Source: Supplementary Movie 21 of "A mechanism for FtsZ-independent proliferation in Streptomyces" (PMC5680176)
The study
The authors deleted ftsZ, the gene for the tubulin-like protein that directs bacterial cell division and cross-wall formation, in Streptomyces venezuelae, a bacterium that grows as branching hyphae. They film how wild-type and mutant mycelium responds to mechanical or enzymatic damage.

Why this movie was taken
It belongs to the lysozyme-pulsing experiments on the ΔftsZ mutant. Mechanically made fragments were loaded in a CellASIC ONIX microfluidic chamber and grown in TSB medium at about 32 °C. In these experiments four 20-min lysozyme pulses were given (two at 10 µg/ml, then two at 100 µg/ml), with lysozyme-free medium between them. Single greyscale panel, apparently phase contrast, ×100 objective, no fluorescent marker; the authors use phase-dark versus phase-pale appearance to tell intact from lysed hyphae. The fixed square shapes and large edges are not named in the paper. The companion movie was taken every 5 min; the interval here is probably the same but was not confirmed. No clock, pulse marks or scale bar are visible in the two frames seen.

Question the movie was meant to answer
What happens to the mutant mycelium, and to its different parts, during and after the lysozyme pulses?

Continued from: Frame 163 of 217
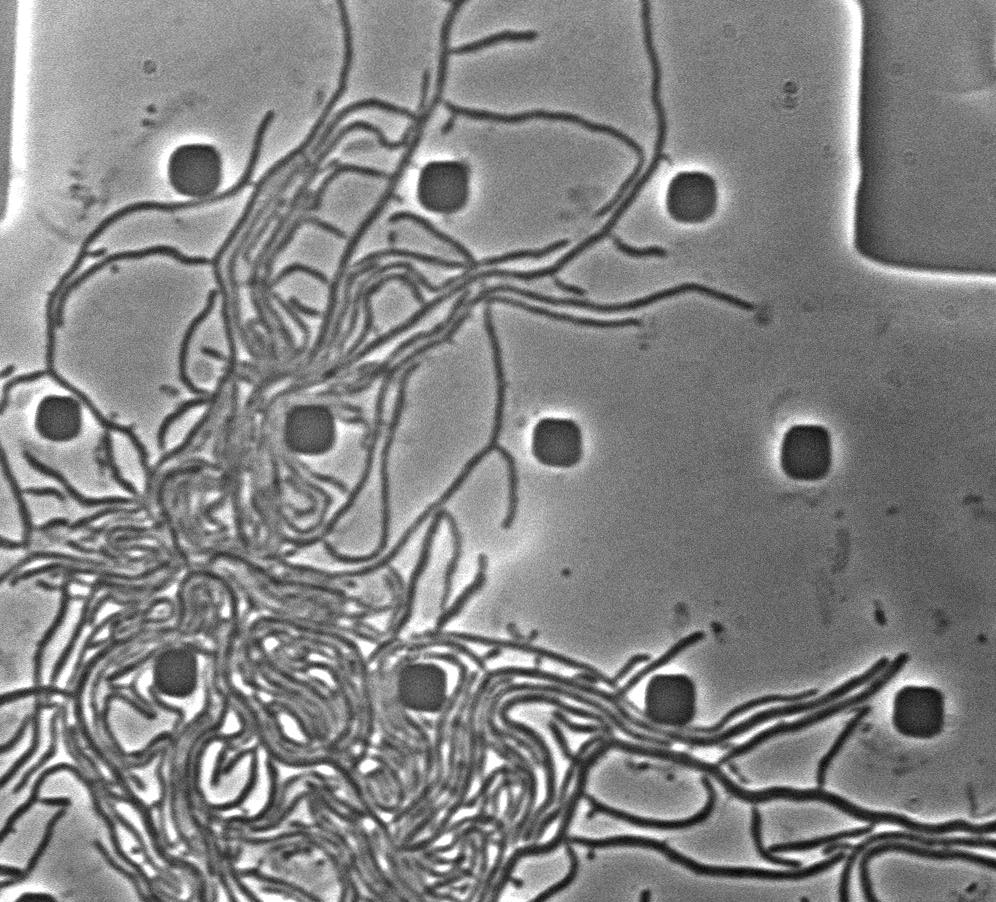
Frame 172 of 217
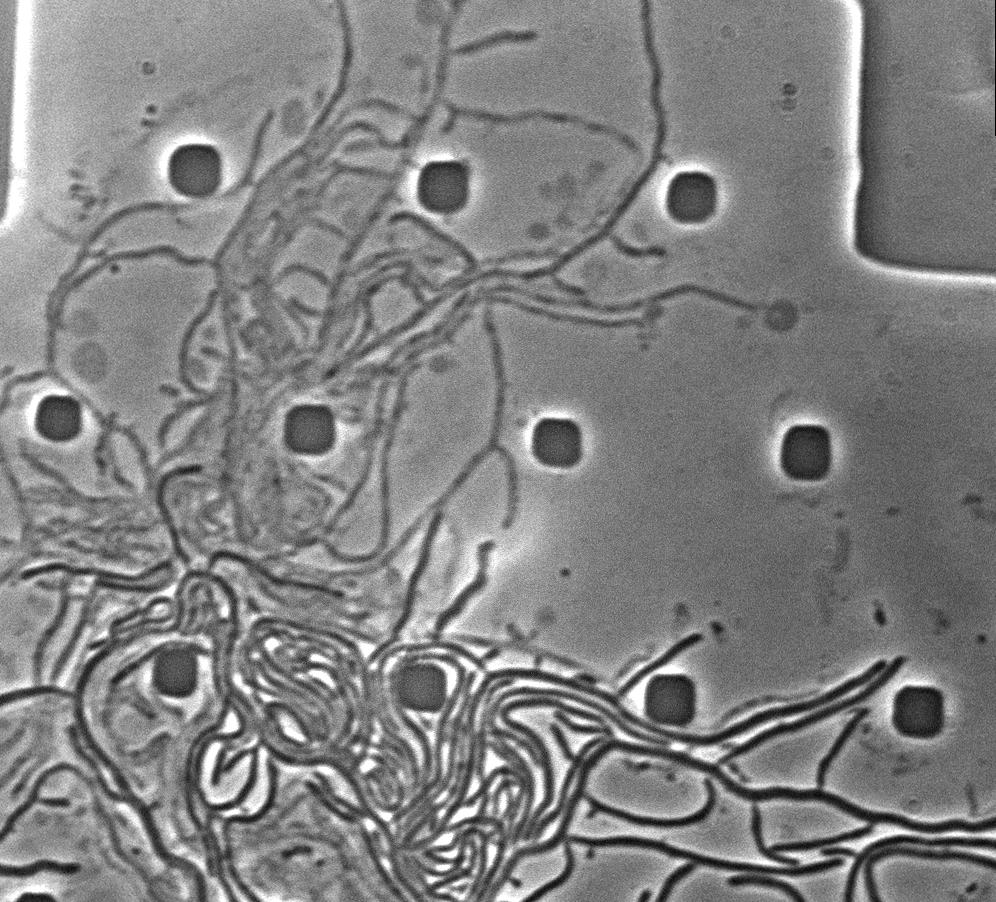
The mycelium is now lysing, but in patches. The arrested upper network and many strands in the tangle pale progressively over several frames, leaving ghost outlines. Round grey bodies wider than a hypha appear beside them, including one at the longest upper-right tip, so the faint material there in my last note was probably early extrusion, not debris. They are probably membrane-bound cytoplasm escaping through weakened wall. A lysozyme pulse, perhaps at the higher dose, would explain this, but none is marked.

Loss stops short of many cells. The stopped leader from the tangle fades while its side branch stays dark, and dark segments end abruptly among ghosts in the lower tangle. This argues against my idea that one breach could empty the whole network: something limits the loss without FtsZ septa, probably cross-membranes, though these are unlabelled here. In the S. coelicolor ftsZ mutant, cross-membranes occur about every 7 µm without any cross-walls [PMC4909990].

Intact cells differ in what they do next. The two dark tips at the right stay stopped. The branch beside the fading descending branch pauses for several frames and then resumes, turning sharply into a zigzag. Strands at the lower edge enter and extend through open medium, so wall synthesis continues there while neighbours empty.

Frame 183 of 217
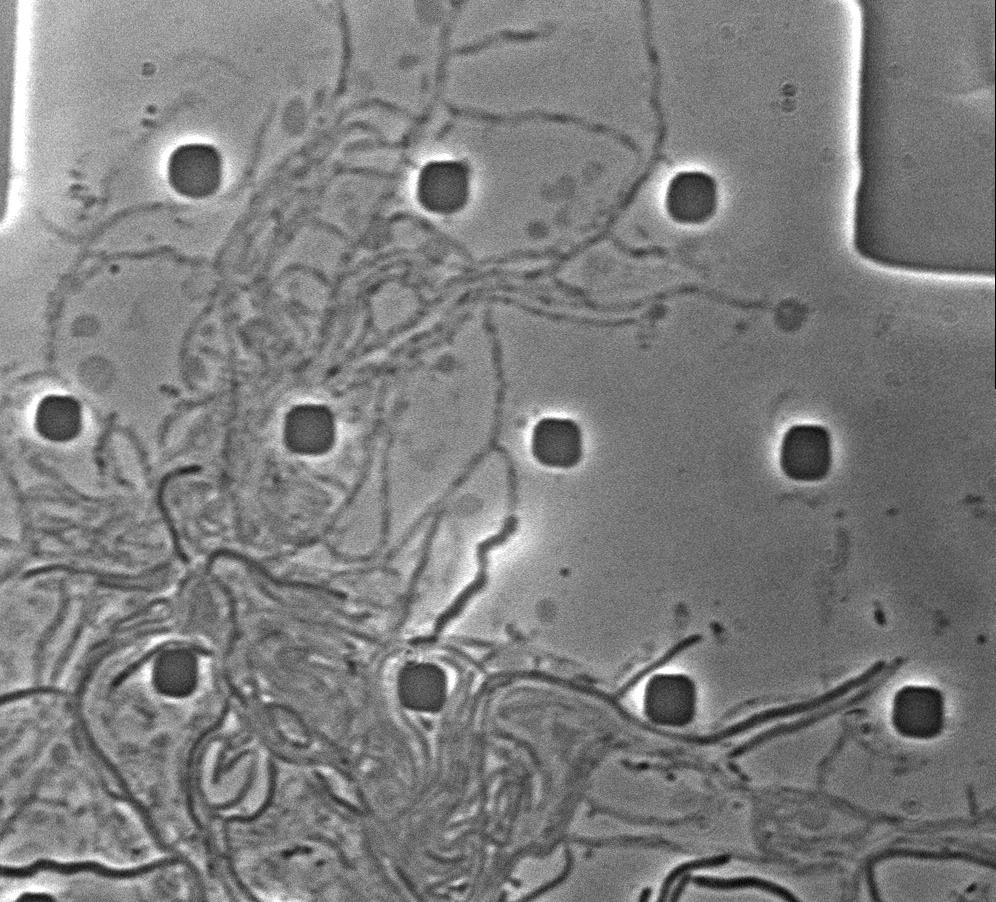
The mycelium loses most of its remaining dark network in a second wave of lysis, while a few cells keep growing. The coils between the two lower posts and strands at the tangle's right edge pale first, then the branching hyphae at the lower right and the loops between; strands curving past the lower-left post hold out longest. Grey, amorphous material fills the gaps between strands, probably cytoplasm escaping through cut wall. Staying dark through the first wave therefore did not mean lasting protection. A new or stronger lysozyme pulse, or delayed failure of already weakened wall, could explain this.

Beside the arrested descending branch, the dark zigzag segment keeps lengthening at its upper tip and, from about the middle of the interval, at its lower end as well, whereas its straight neighbour pales late. Growth at both ends suggests a sealed compartment with polarity sites, probably DivIVA-based, at each end. Dark strands near the lower edge also lengthen, the one at the lower left throughout. Of the paired hyphae at the right, one stays mostly dark but static; the other fades, especially near its tip. Such local survival without FtsZ supports sealing by cross-membranes, still unseen here.

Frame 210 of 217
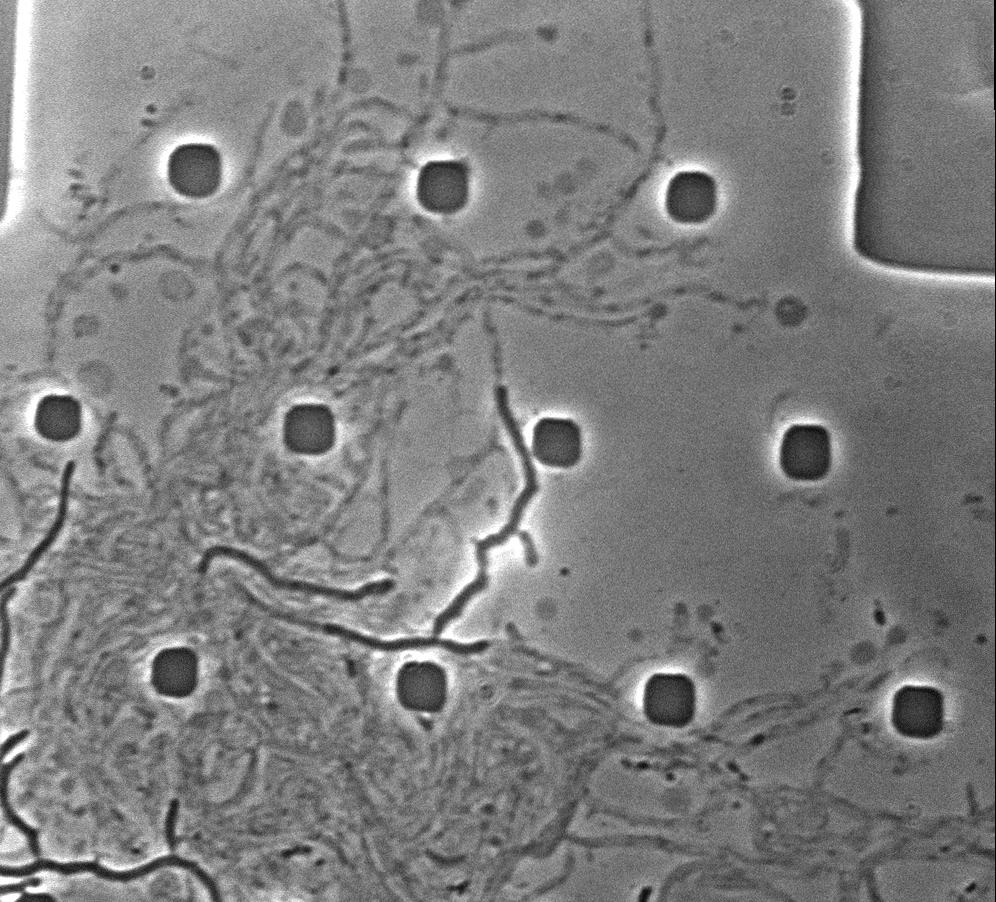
The mycelium is reduced to a few sealed survivors, and these now rebuild it. Nearly all of the lower tangle pales within the first few frames. The paired hyphae at the right follow, so my note that one of them survived held only briefly. Some dark segments fail later: those at the lower edge, then the strand over the lower-left post, lost between two frames while neighbours grow. Such staggered loss suggests separate compartments with weakened walls failing one by one, though pulse timing remains unknown.

The zigzag segment extends steadily at both ends, its upper tip advancing about half a hyphal width per frame, and opens a side bud late. Both ends follow pale ghosts; growth inside the empty wall is possible, but growth alongside would look similar. The dark fragment nearby lengthens mainly at one end, and the lower-left hypha branches. Survivors therefore keep turgor beside emptied wall and regenerate polarity sites, probably DivIVA-based, without FtsZ. The arrested upper network stays empty.

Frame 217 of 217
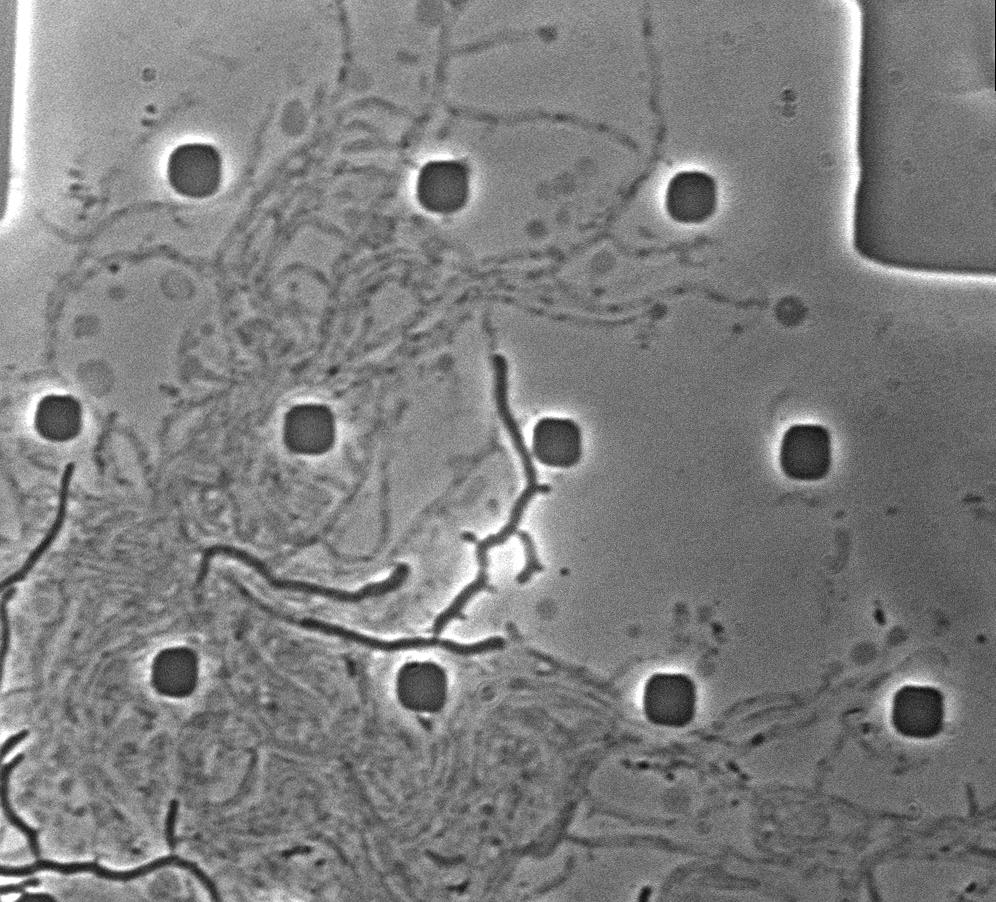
The surviving compartments are rebuilding the mycelium unevenly. The zigzag survivor now branches at many sites: its late side bud lengthens and starts to fork, and several short stubs open along its shaft, some at bends. Its upper tip keeps advancing at a little under half a hyphal width per frame, so branching has not stopped the leader. New polarity sites, probably DivIVA-based, are evidently forming in wall that survived lysis. The strand that grew out from its lower end extends both ways along pale ghosts, and the nearby fragment grows mainly at its broad, upturned end.

The lower-left hyphae stay dark but do not advance, so my note that survivors rebuild applies only to some; intact contents do not guarantee active wall synthesis. Ghosts and extruded round bodies neither refill nor grow, and no further lysis is visible.

The movie thus ends with regrowth from isolated survivors. Losing FtsZ did not make damage fatal everywhere, which fits sealing by cross-membranes, though these were never seen directly.

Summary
Streptomyces hyphae grow by inserting wall at their tips and branch by making new tips, and this movie shows that neither process needs FtsZ. Times use the 5-min interval stated for a companion movie that shows part of this same field. Two sheared fragments restart growth by frame 28 (about 2 h). They branch by frame 48 (4 h) and form a dense mycelium by frame 128 (10.5 h), in which tips deflect off one another and crowded strands buckle, probably from continued wall insertion. At about frame 130 (11 h) the upper-right tips stop almost together, while other hyphae in the same medium keep growing for another 2.5 h. Around frames 160–162 (13.5 h) most of these stop too. From about frame 163 to 172 (13.5–14 h) the long-arrested network and parts of the tangle pale and release round bodies. Most other hyphae empty in a second wave (about 175–190) and in scattered late failures up to about frame 202 (17 h). A few dark segments keep their contents, and some extend and branch among the ghosts by frame 217 (18 h). Retention probably depends on cross-membranes, which divide hyphae of an ftsZ mutant in S. coelicolor [PMC4909990] but are not visible here.

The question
The movie answers this partly. The mycelium responds in steps: growth arrest of one network (frame 130), arrest of most of the rest (160–162), lysis of the arrested upper network and parts of the tangle (163–172), then of most remaining coils and branches (175–190), then of isolated segments (to about 202). Isolated compartments survive, and some regrow. The zigzag survivor pauses only for several frames around 163–168 and then grows through the second wave. FtsZ septa are therefore not needed to limit damage. The sharp arrests and lysis waves may follow pulses, but the pulses are unmarked, so no step can be assigned to a dose, and "during" cannot be separated from "after". The sealing structure is unlabelled, and without a wild-type panel its efficiency cannot be compared.

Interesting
1. One network arrests while neighbours grow (frames 130–160), stays phase-dark for about 2.5 h, and is then among the first to lyse. Shared cytoplasm may have lost turgor or wall synthesis, perhaps after early sublethal lysozyme damage. Supplementary Movie 22, whose conditions I could not confirm, shows the same order: dark hyphae stop by about its frame 91 and most empty around frames 123–126. The arrest is clear; the cause is a guess. Logged pulse times, a no-lysozyme control, and membrane-potential and wall-synthesis dyes would test it.

2. The zigzag survivor grows at both ends and branches at many sites (178–217), with its upper tip at about half the pace of leaders before damage. Sealed ends may become new poles, and lysozyme-altered wall may favour branching. The growth is certain; the mechanism is not. Fluorescent DivIVA and a membrane dye would show whether foci form at sealed ends, and branch spacing could be compared with undamaged hyphae.

3. Round bodies persist beside ghosts without visible growth (172–217). They may be membrane-bound cytoplasm, possibly protoplasts able to revert. I am moderately sure they are extruded contents and unsure they are viable. Membrane, DNA and viability dyes, with longer culture in osmoprotective medium, would test this.

